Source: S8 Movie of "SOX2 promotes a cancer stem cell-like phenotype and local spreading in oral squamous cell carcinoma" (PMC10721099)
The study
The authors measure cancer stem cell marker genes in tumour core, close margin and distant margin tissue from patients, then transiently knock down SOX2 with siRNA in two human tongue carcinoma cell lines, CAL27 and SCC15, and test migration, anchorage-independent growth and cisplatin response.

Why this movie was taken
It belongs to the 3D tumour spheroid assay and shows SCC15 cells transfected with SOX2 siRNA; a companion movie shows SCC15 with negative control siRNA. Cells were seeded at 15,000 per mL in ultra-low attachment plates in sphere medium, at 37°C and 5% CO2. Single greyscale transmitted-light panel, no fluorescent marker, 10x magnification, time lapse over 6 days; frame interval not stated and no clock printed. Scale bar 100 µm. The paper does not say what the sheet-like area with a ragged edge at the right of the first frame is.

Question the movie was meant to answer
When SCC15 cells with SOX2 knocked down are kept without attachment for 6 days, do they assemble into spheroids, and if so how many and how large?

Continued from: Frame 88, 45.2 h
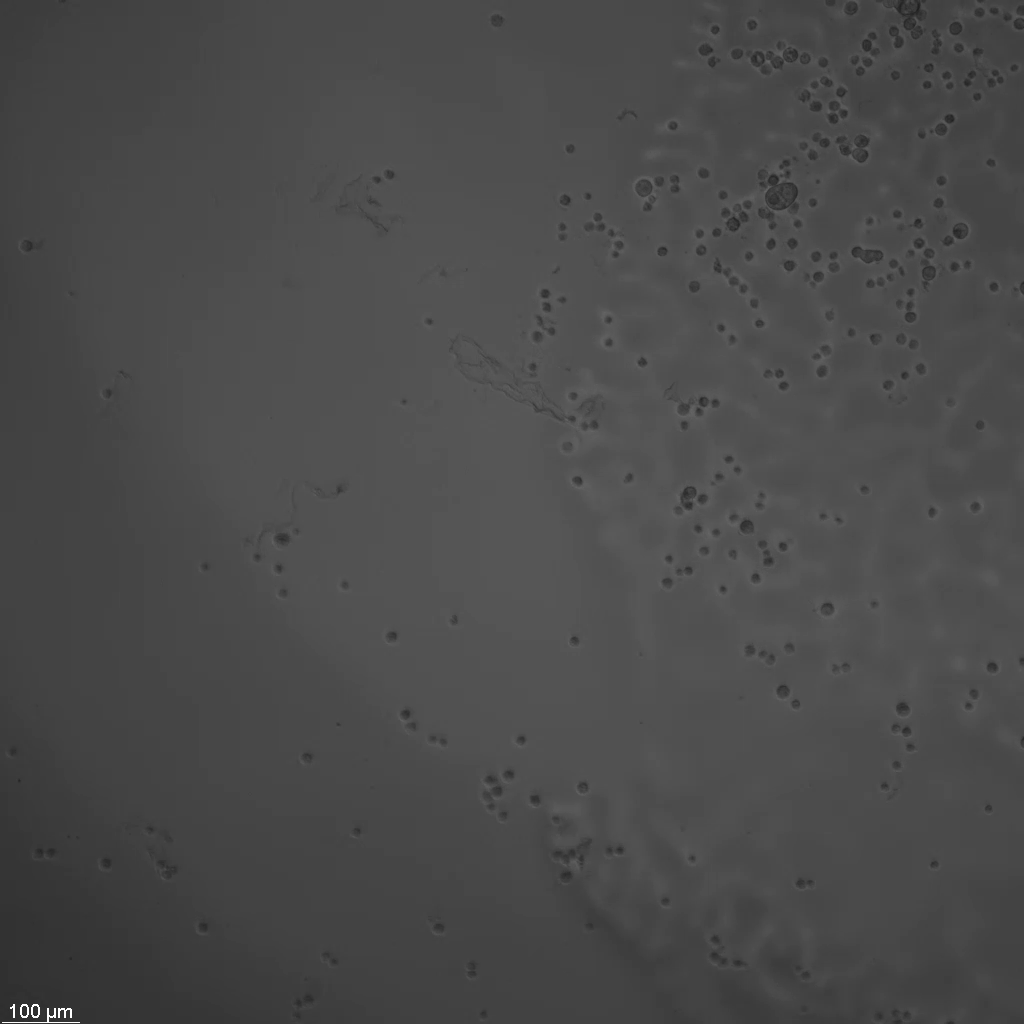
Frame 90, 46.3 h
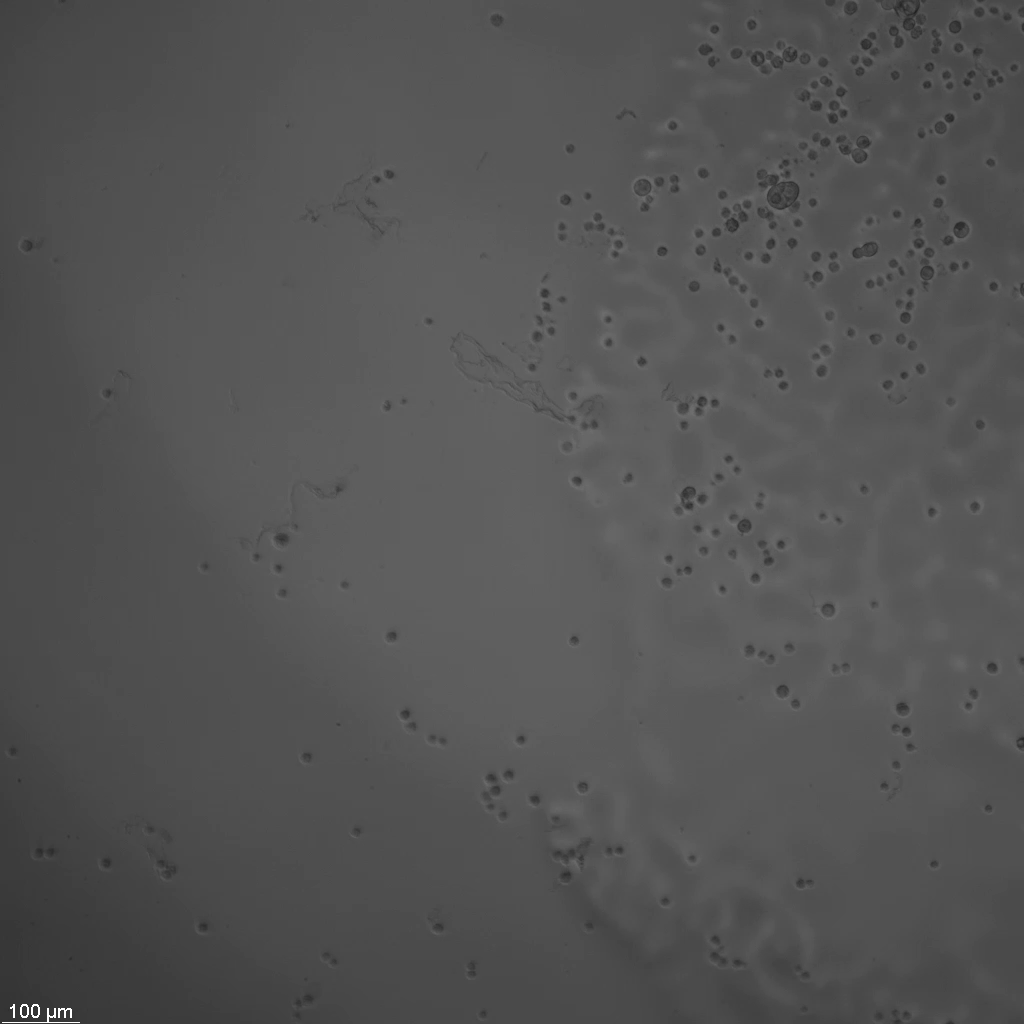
The SCC15 cells tighten one contact in this hour, but no cluster visibly recruits a new cell. Beside the densest region, the chain of three reads as two lobes from 45.7 h and has shortened to about 33 µm, with one rounder, larger lobe beside a small one. Two of its cells may be drawing together under cortical tension, or the chain may have turned so that one lobe hides another. The largest knot keeps its internal boundaries and its width of about 38 µm, so its cells cohere without fusing into one smooth body.

The grainy body on open ground travels nearly 300 µm, at roughly 4–5 µm per minute, while nearby cells hold their places. Carcinoma cells usually crawl more slowly than this, so fluid is probably carrying it. That supports my reading that it drifted in, and shows that chance encounters can still bring bodies together. No division is visible.

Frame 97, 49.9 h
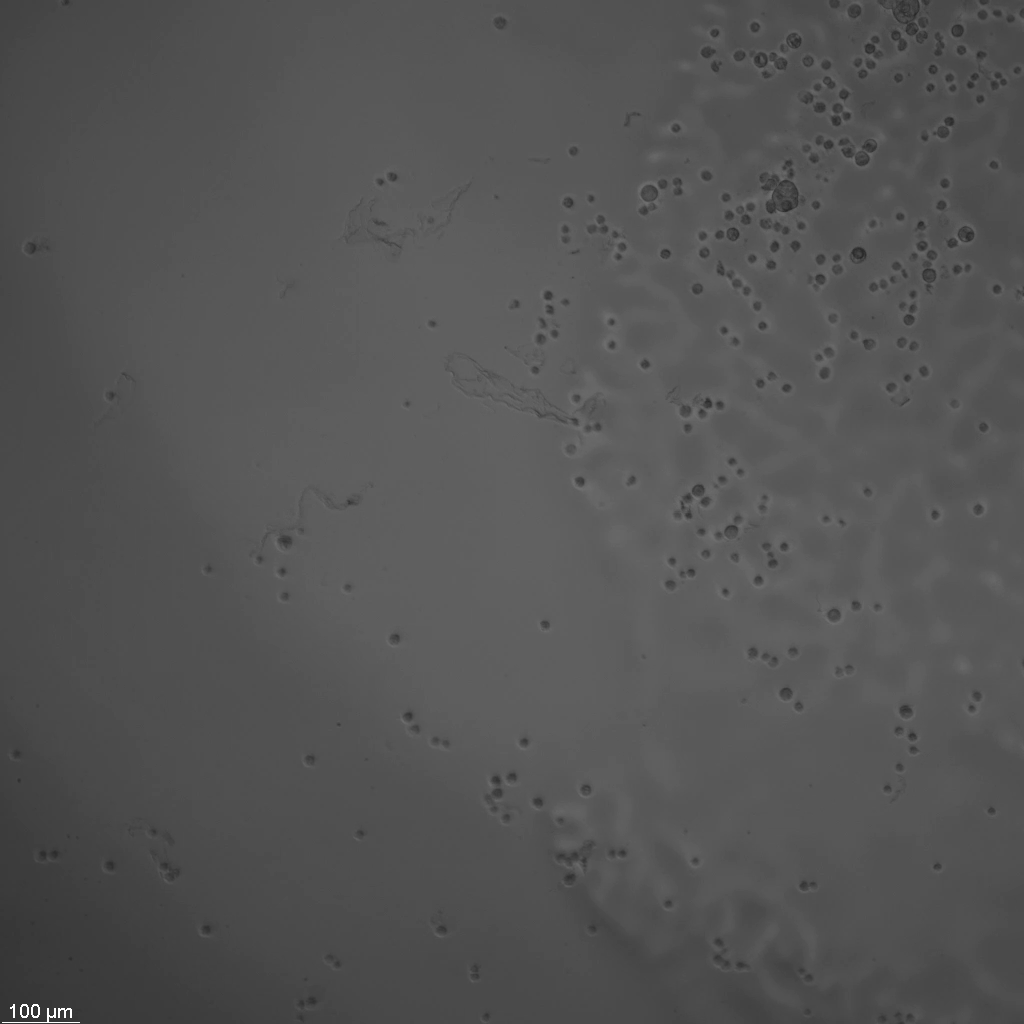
The SCC15 cells mostly turn and loosen over these hours rather than compact. Beside the densest region, the two-lobed body foreshortens by 48.9 h and now looks like one ball about 21 µm wide. The small dark lobe lies in front of the larger, paler one, with both outlines visible, so this is the same body seen end-on, not two lobes drawn together. The largest knot has also turned, from an oval to a pear shape, at about 38 µm, and a dark cell now rests against its edge. The cluster above it remains a set of separate round cells.

Adhesion elsewhere stays weak: the mid-field body opens from about 48 h, and by 49.4 h its largest round cell has moved off the others. One extra cell appears near a larger cell low on the sheet; no furrow is seen, and a similar cell lay about 150 µm away an hour earlier, so arrival by flow is likelier than division. At two days, local cohesion is visible but growth is not; survival cannot be judged from outlines.

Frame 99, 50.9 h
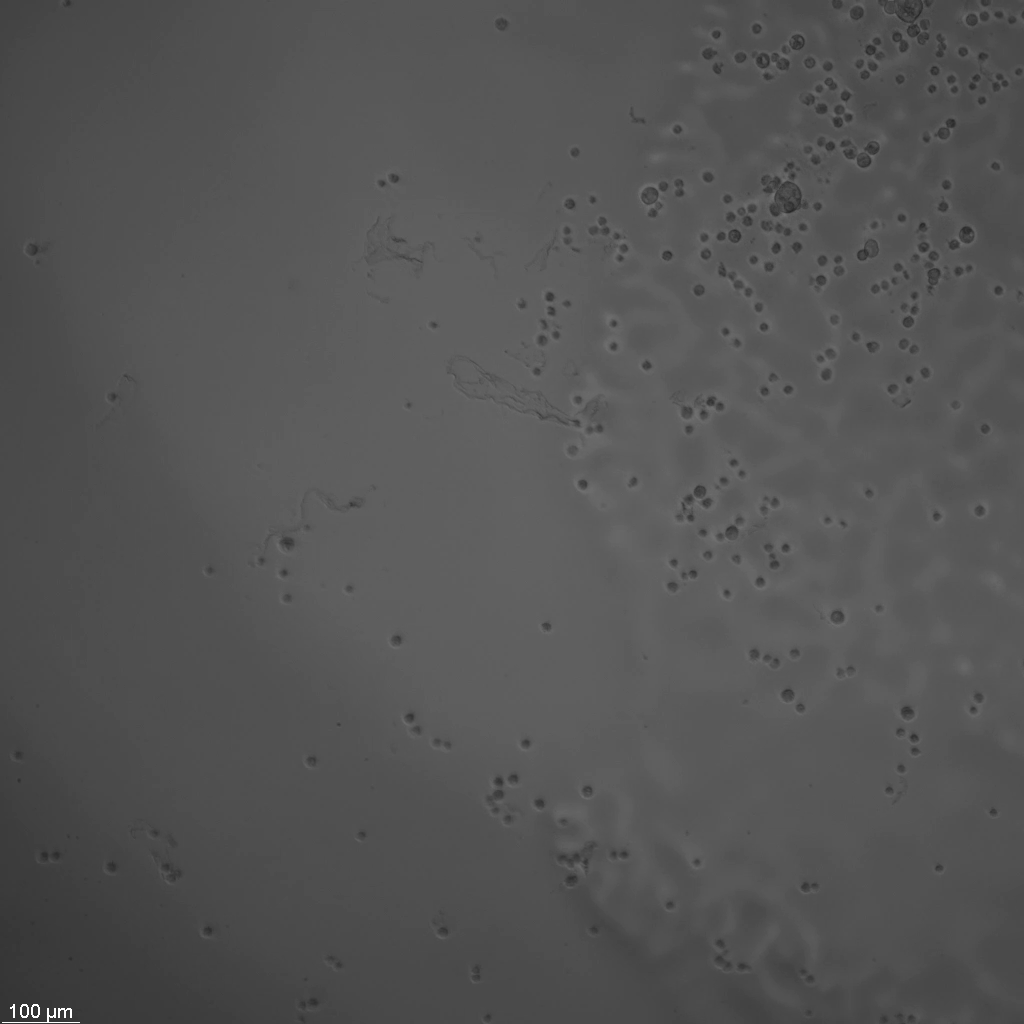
The SCC15 body beside the densest region turns back into view without changing its make-up. It looks round until about 50.4 h, with the dark lobe in front of the pale one, then by 50.9 h the two lie side by side: a small dark lobe against a larger, paler, oval one. Its cells have therefore stayed attached through a full turn, which shows real but limited cohesion, enough to hold a pair of lobes together and not enough to draw them into one sphere. A swelling bleb on a stressed cell could also look pale, but would not explain the repeated overlap. A nearby round body becomes irregular and lobed too, and the largest knot again shows a side lobe at about the same width.

Lower on the sheet, the extra cell beside the larger one is gone within half an hour while the larger one hardly changes, and a similar cell appears about 160 µm away beside a mid-field pair. If it is the same cell, it was only passing through on the flow. Most other cells hold their places as round singles, with no visible growth in cell number.

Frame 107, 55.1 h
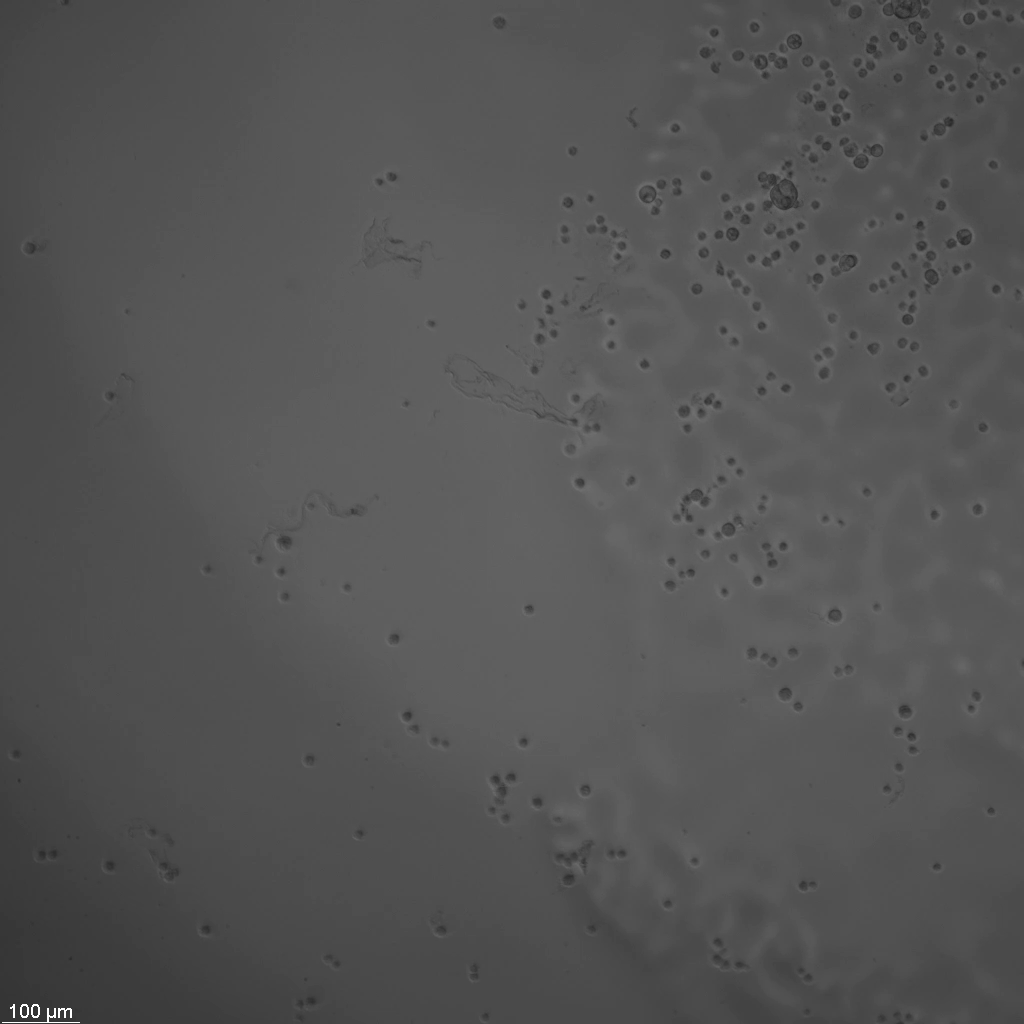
The SCC15 clusters keep cycling between rounder and lobed forms, so their cells still cohere without locking into one stable surface. Beside the densest region, the body with a pale lobe is elongated and darker by 53.0 h, nearly round at 54.6 h, then lobed again at 55.1 h, having drifted about 30 µm to touch a neighbouring group. A one-way swelling bleb now looks less likely; a small, weakly joined cluster that turns and shifts fits better. The largest knot likewise looks rounder at 53.0 h but has several lobes at 55.1 h, still about 40 µm wide. By contrast, the nearby body that was irregular at 50.9 h has become smoother, probably through cortical tension or turning.

A single cell on open ground shifts about 25 µm, mostly after 53.5 h, slow enough for crawling or gentle flow. Most other cells stay round and separate. With no clear division or lasting recruitment, spheroid growth remains negligible; whether SOX2 loss causes this needs the control.

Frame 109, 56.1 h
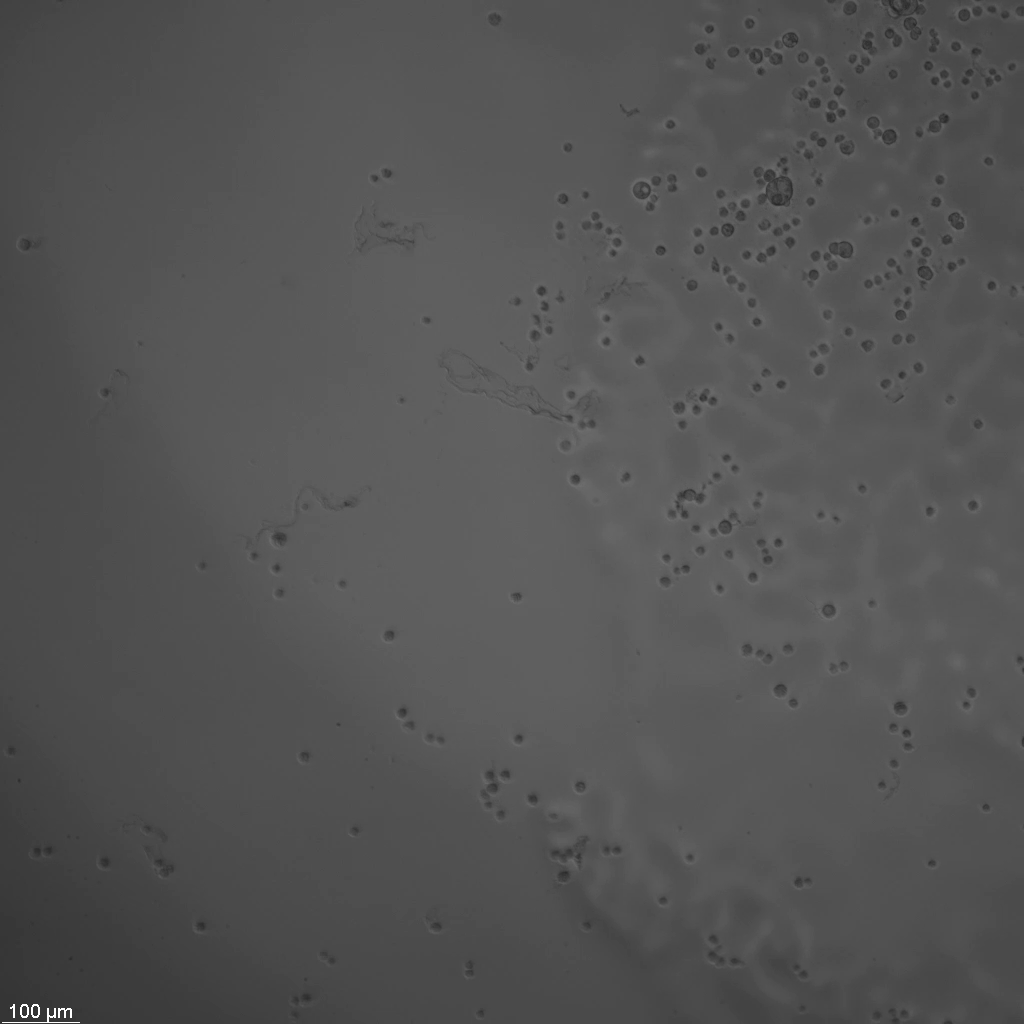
The SCC15 cells are still exchanging neighbours rather than building a spheroid, with contacts strong enough to link small bodies but too weak to hold a group. In the densest region, two adjacent round bodies leave a third by 55.6 h, their midpoint about 25 µm from where it was and nearly 40 µm away by 56.1 h. They turn around each other and stay within about one diameter, though a small gap is open by 56.1 h. Weak adhesion within the pair would explain this, but so would shared fluid flow.

The body with a pale lobe that had reached a neighbouring group at 55.1 h has turned and stands slightly clear of it, still clearly two-lobed, so that contact did not mature. Another round body shifts about 12–16 µm and becomes lobed, while the largest knot returns to a smoother oval at about 38 µm. Turning and cortical tension remain hard to separate.

A lone cell on open ground moves about 11 µm in the first half hour, then almost stops, which suits weak crawling or intermittent flow. No division or lasting recruitment is visible.

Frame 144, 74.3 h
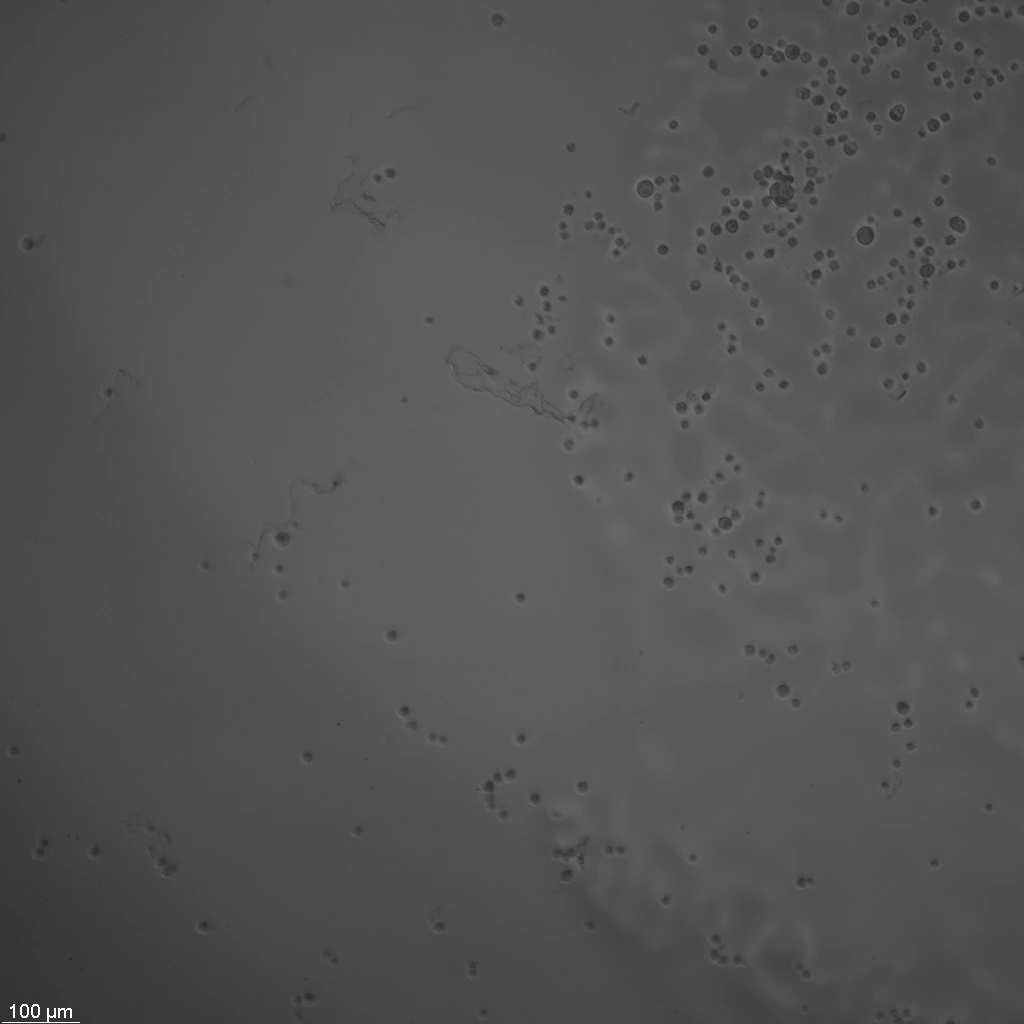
Over these 18 h the largest SCC15 knot breaks up at its edge while small bodies nearby become smoother. At 58.2 h a dark piece about 15–17 µm across bulges from the knot's side; by 59.8 h it lies clear, and the knot, 38 µm wide until then, narrows to 34 µm by 62 h and about 31 µm by 74.3 h. Within about 60 µm of it, separate bodies increase from about 7 to 10. The knot is therefore shedding cells or cell-sized pieces, from weak junctions or expulsion of dying cells.

Beside the densest region, what is probably the two-lobed body I followed at 56.1 h is a single oval by about 59 h, has rounded by about 68 h and is still a ball, about 23 µm wide, at 74.3 h. A lobed neighbour and the pale, irregular mid-field cluster become smoother too. Maturing cadherin contacts and cortical tension could produce this; cell-in-cell engulfment, known in detached carcinoma cells, or swelling could look alike. My 56.1 h view that contacts were too weak to hold a group now looks too general.

Most cells are still separate, with no obvious rise in number. SOX2 may be recovering by day three, but that is unmeasured.

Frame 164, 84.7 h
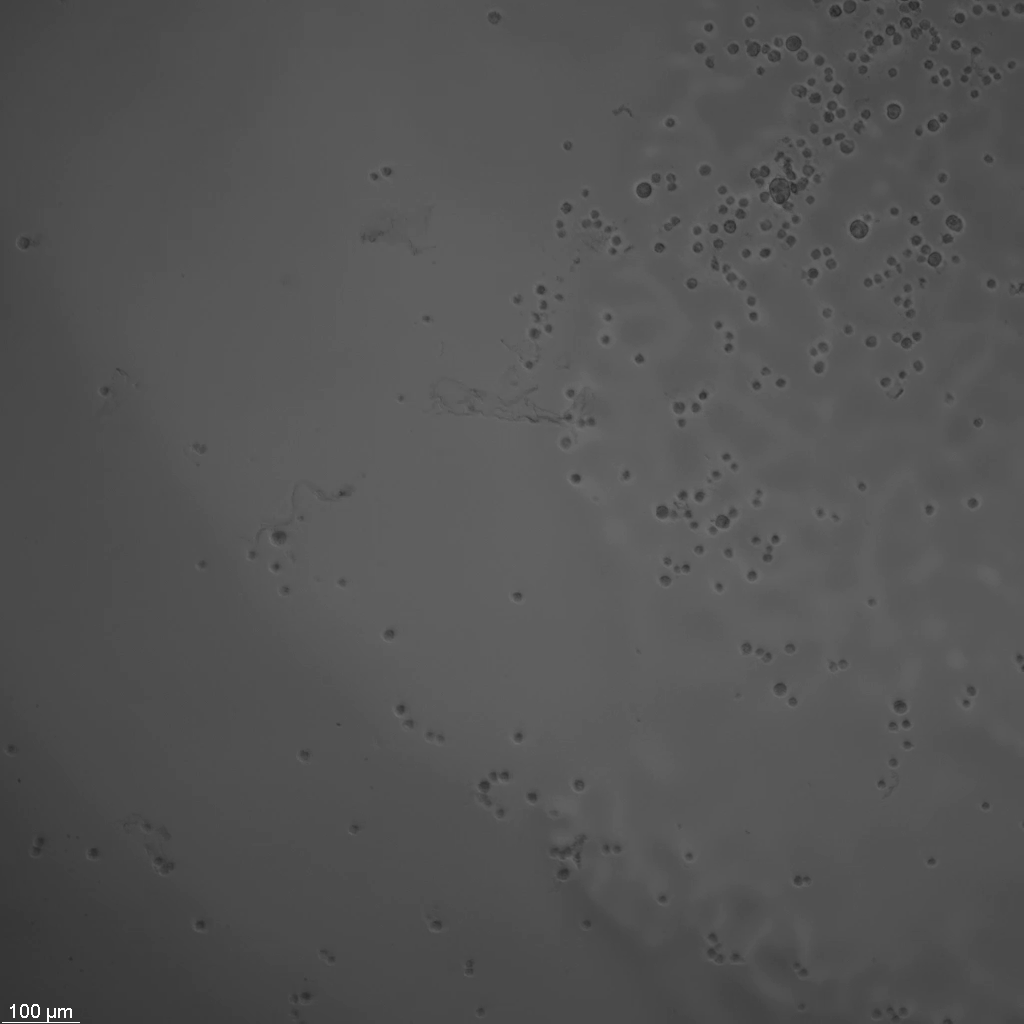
The SCC15 cells have settled into a slow phase: some small bodies now hold together, but groups do not merge into larger spheroids. The large round bodies flanking the densest region keep smooth outlines of about 23–26 µm through these 10 h, unlike earlier clusters that rounded and reopened. That strengthens my 74.3 h case for local cohesion, probably from mature cadherin contacts and cortical tension, though swollen single cells or cell-in-cell structures remain possible. The largest knot looks rounder but no wider, despite the single cells crowded around it.

Recruitment stays weak. On the sheet's densely populated side, a few small cells gather into a loose cluster, still with separate outlines, while a mid-field rounded body edges about 20 µm away from its neighbours, mostly after 79 h. Growth by division is not visible.

The tethered strand swings sharply between 81.1 and 83.2 h, then partly back, while the cells at its base stay put. Fluid therefore moves loose material without carrying most cells along.

